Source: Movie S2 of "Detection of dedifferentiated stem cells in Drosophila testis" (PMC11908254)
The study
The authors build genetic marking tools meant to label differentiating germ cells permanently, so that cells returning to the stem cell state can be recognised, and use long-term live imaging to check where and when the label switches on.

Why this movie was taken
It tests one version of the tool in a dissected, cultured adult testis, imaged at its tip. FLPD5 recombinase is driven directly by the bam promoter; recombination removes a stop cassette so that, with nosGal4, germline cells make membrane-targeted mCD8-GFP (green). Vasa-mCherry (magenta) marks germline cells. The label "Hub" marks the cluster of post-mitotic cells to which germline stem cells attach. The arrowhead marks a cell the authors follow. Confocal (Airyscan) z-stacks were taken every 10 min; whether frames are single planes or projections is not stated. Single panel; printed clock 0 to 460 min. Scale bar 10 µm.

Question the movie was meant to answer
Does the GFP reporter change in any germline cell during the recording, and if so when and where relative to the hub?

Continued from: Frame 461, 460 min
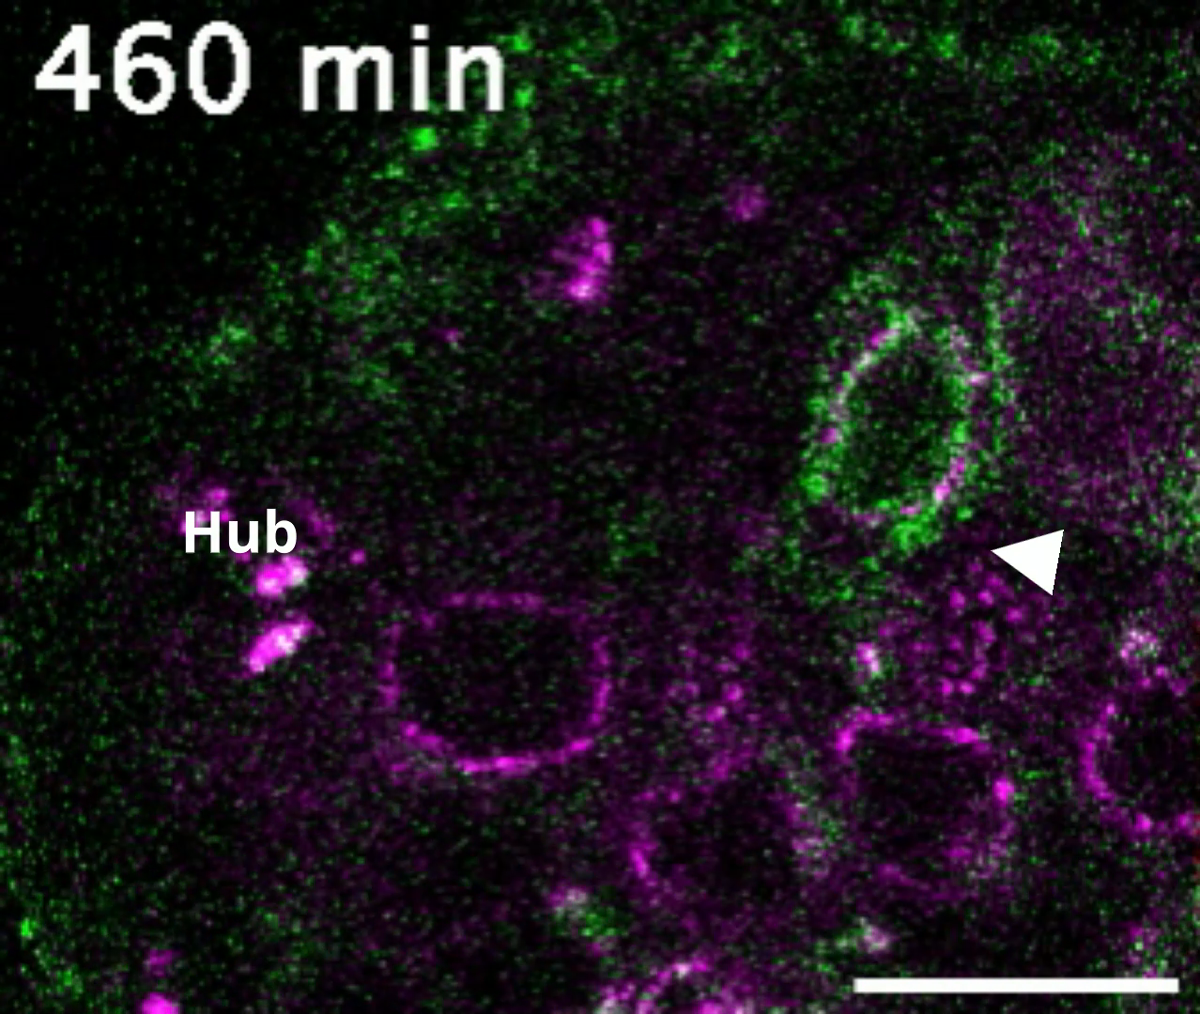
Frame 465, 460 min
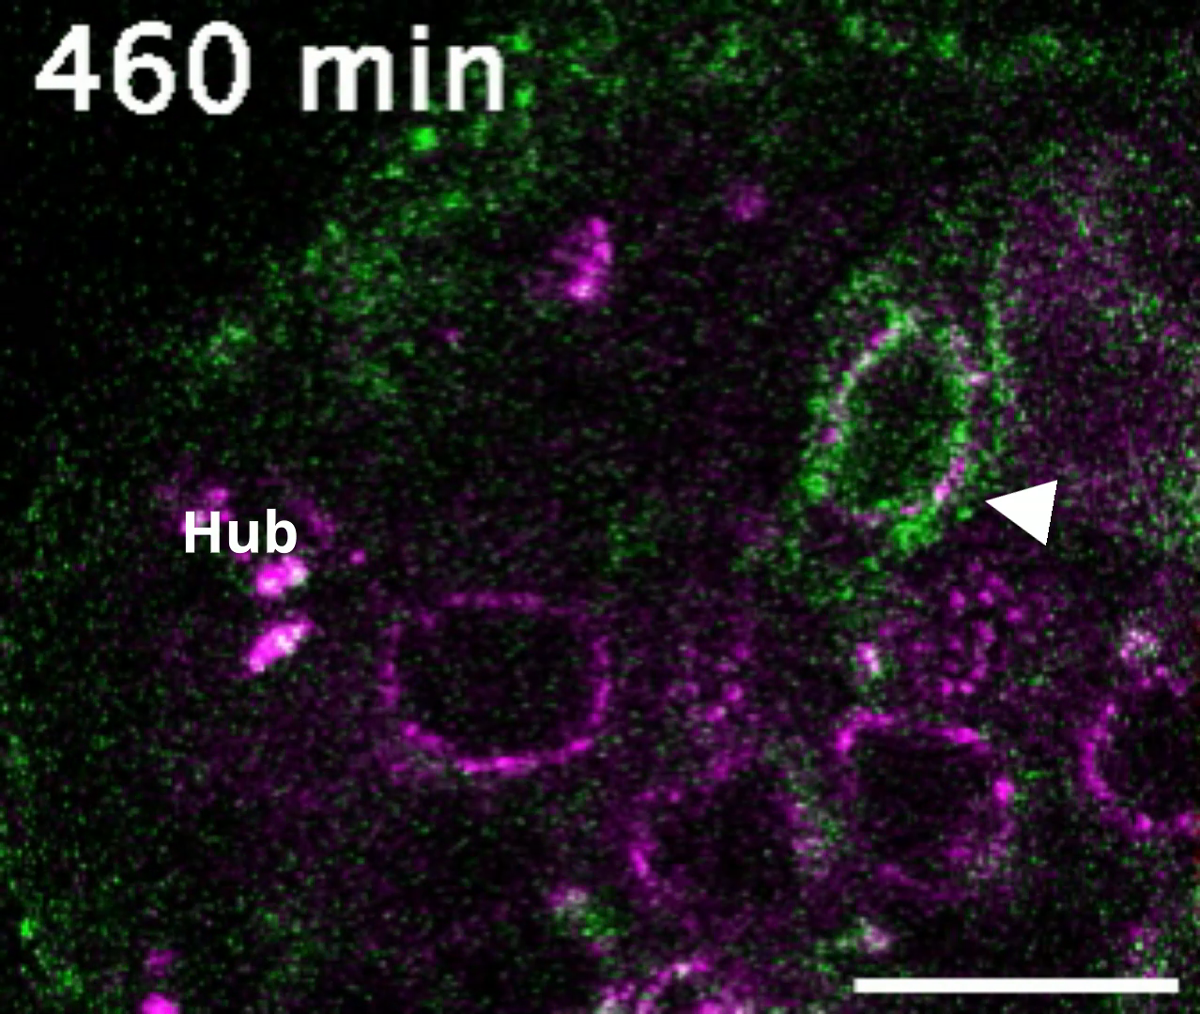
The germ cells have not changed: this is the same 460 min time point, with every Vasa-mCherry granule and the GFP signal identical, so no further biological time has passed. Only the authors' arrowhead has moved, catching up with the GFP-ringed cell. This supports the earlier reading that the annotation lags behind tissue movement, and that this is the cell they follow.

The recording therefore ends with this germline cell in interphase about 21 µm from the hub, its reporter on around the nucleus. Bam-driven FLPD5 has very probably removed its stop cassette, but the excision must precede visible GFP by an unknown delay, so the movie does not time bam expression itself. The germ cell beside the hub still has a Vasa ring without GFP. A continuous plasma membrane outline, the expected destination of mCD8-GFP, is still not established.

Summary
In the testis tip, hub and somatic signals keep attached germ cells as stem cells. From other work, displaced daughters become connected spermatogonia that switch on bam. Here, bam-driven FLPD5 should remove a stop cassette so that nosGal4 can drive lasting mCD8-GFP.

The followed cell, which the authors call a gonialblast, had no reporter until 130 min. Broken GFP arcs at 140 to 150 min became a weak ring around its nucleus at 160 min, clear by 170 min. GFP on the rim then rose from about twice to about eight times the level on unlabelled nuclei by 360 min and stayed near that level to 450 min. A mottled patch replaced the ring at 270 to 300 min, probably a grazing section. The pattern fits new mCD8-GFP in the nuclear envelope and ER; a continuous plasma membrane outline was never established.

The cell drifted from about 20 to 25 µm from the hub by 80 to 150 min, then stayed at 19 to 22 µm from 170 min on, without visible division or return. Its movements largely matched its neighbours', so tissue shifting probably caused them.

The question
Yes. One Vasa-positive germ cell gained GFP between 130 and 170 min, 20 to 25 µm from the hub, and kept it to 460 min. It was not the only labelled cell. A germ cell 28 to 30 µm from the hub already had a GFP rim when it came into section at 170 min, in a region with GFP signal from early in the movie. Another, 20 to 23 µm away, showed a weak rim from about 340 min. Hub-adjacent germ cells stayed unlabelled whenever seen.

This strongly supports stop-cassette removal, but excision came earlier by an unknown delay, and bam was not imaged. Shifting sections make the rise approximate and could hide other positive cells. Three cells in one testis cannot establish where the tool usually activates.

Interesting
1. If the followed cell is a gonialblast, the tool fired early: a bam-Gal4 driver is reported in 4- to 8-cell spermatogonia and not in gonialblasts [PMC6070334]. Low-level bam promoter activity could be enough for a recombinase, or the cell could belong to a cyst. The authors' Movie S1 shows a hub-attached stem cell turning GFP-positive with a related system, so GFP alone need not prove prior differentiation. Confidence is high for the activation, low for the stage. Fusome and ring canal markers with full z-stacks would settle it.

2. GFP stayed mainly perinuclear for about five hours after its first ring. Slow transport, ER retention or weak surface signal could explain this. Confidence is moderate, because sections shift and neighbouring membranes are unmarked. ER, Golgi and plasma membrane markers, with a secretion pulse-chase, would separate these.

3. A broad, smooth domain with more than twice the Vasa signal of normal cytoplasm, and no nuage rings, lay near the cell from 300 to 390 min; a similar one appears in Movie S1. Cyst cells are known to engulf and acidify live spermatogonia, but Vasa staining is weaker in such dying cells [PMC9205596]. A dying cyst would therefore need mCherry to outlast Vasa; synchronous mitosis is another possibility. Confidence is low for any cause. Histone markers and LysoTracker would distinguish them.

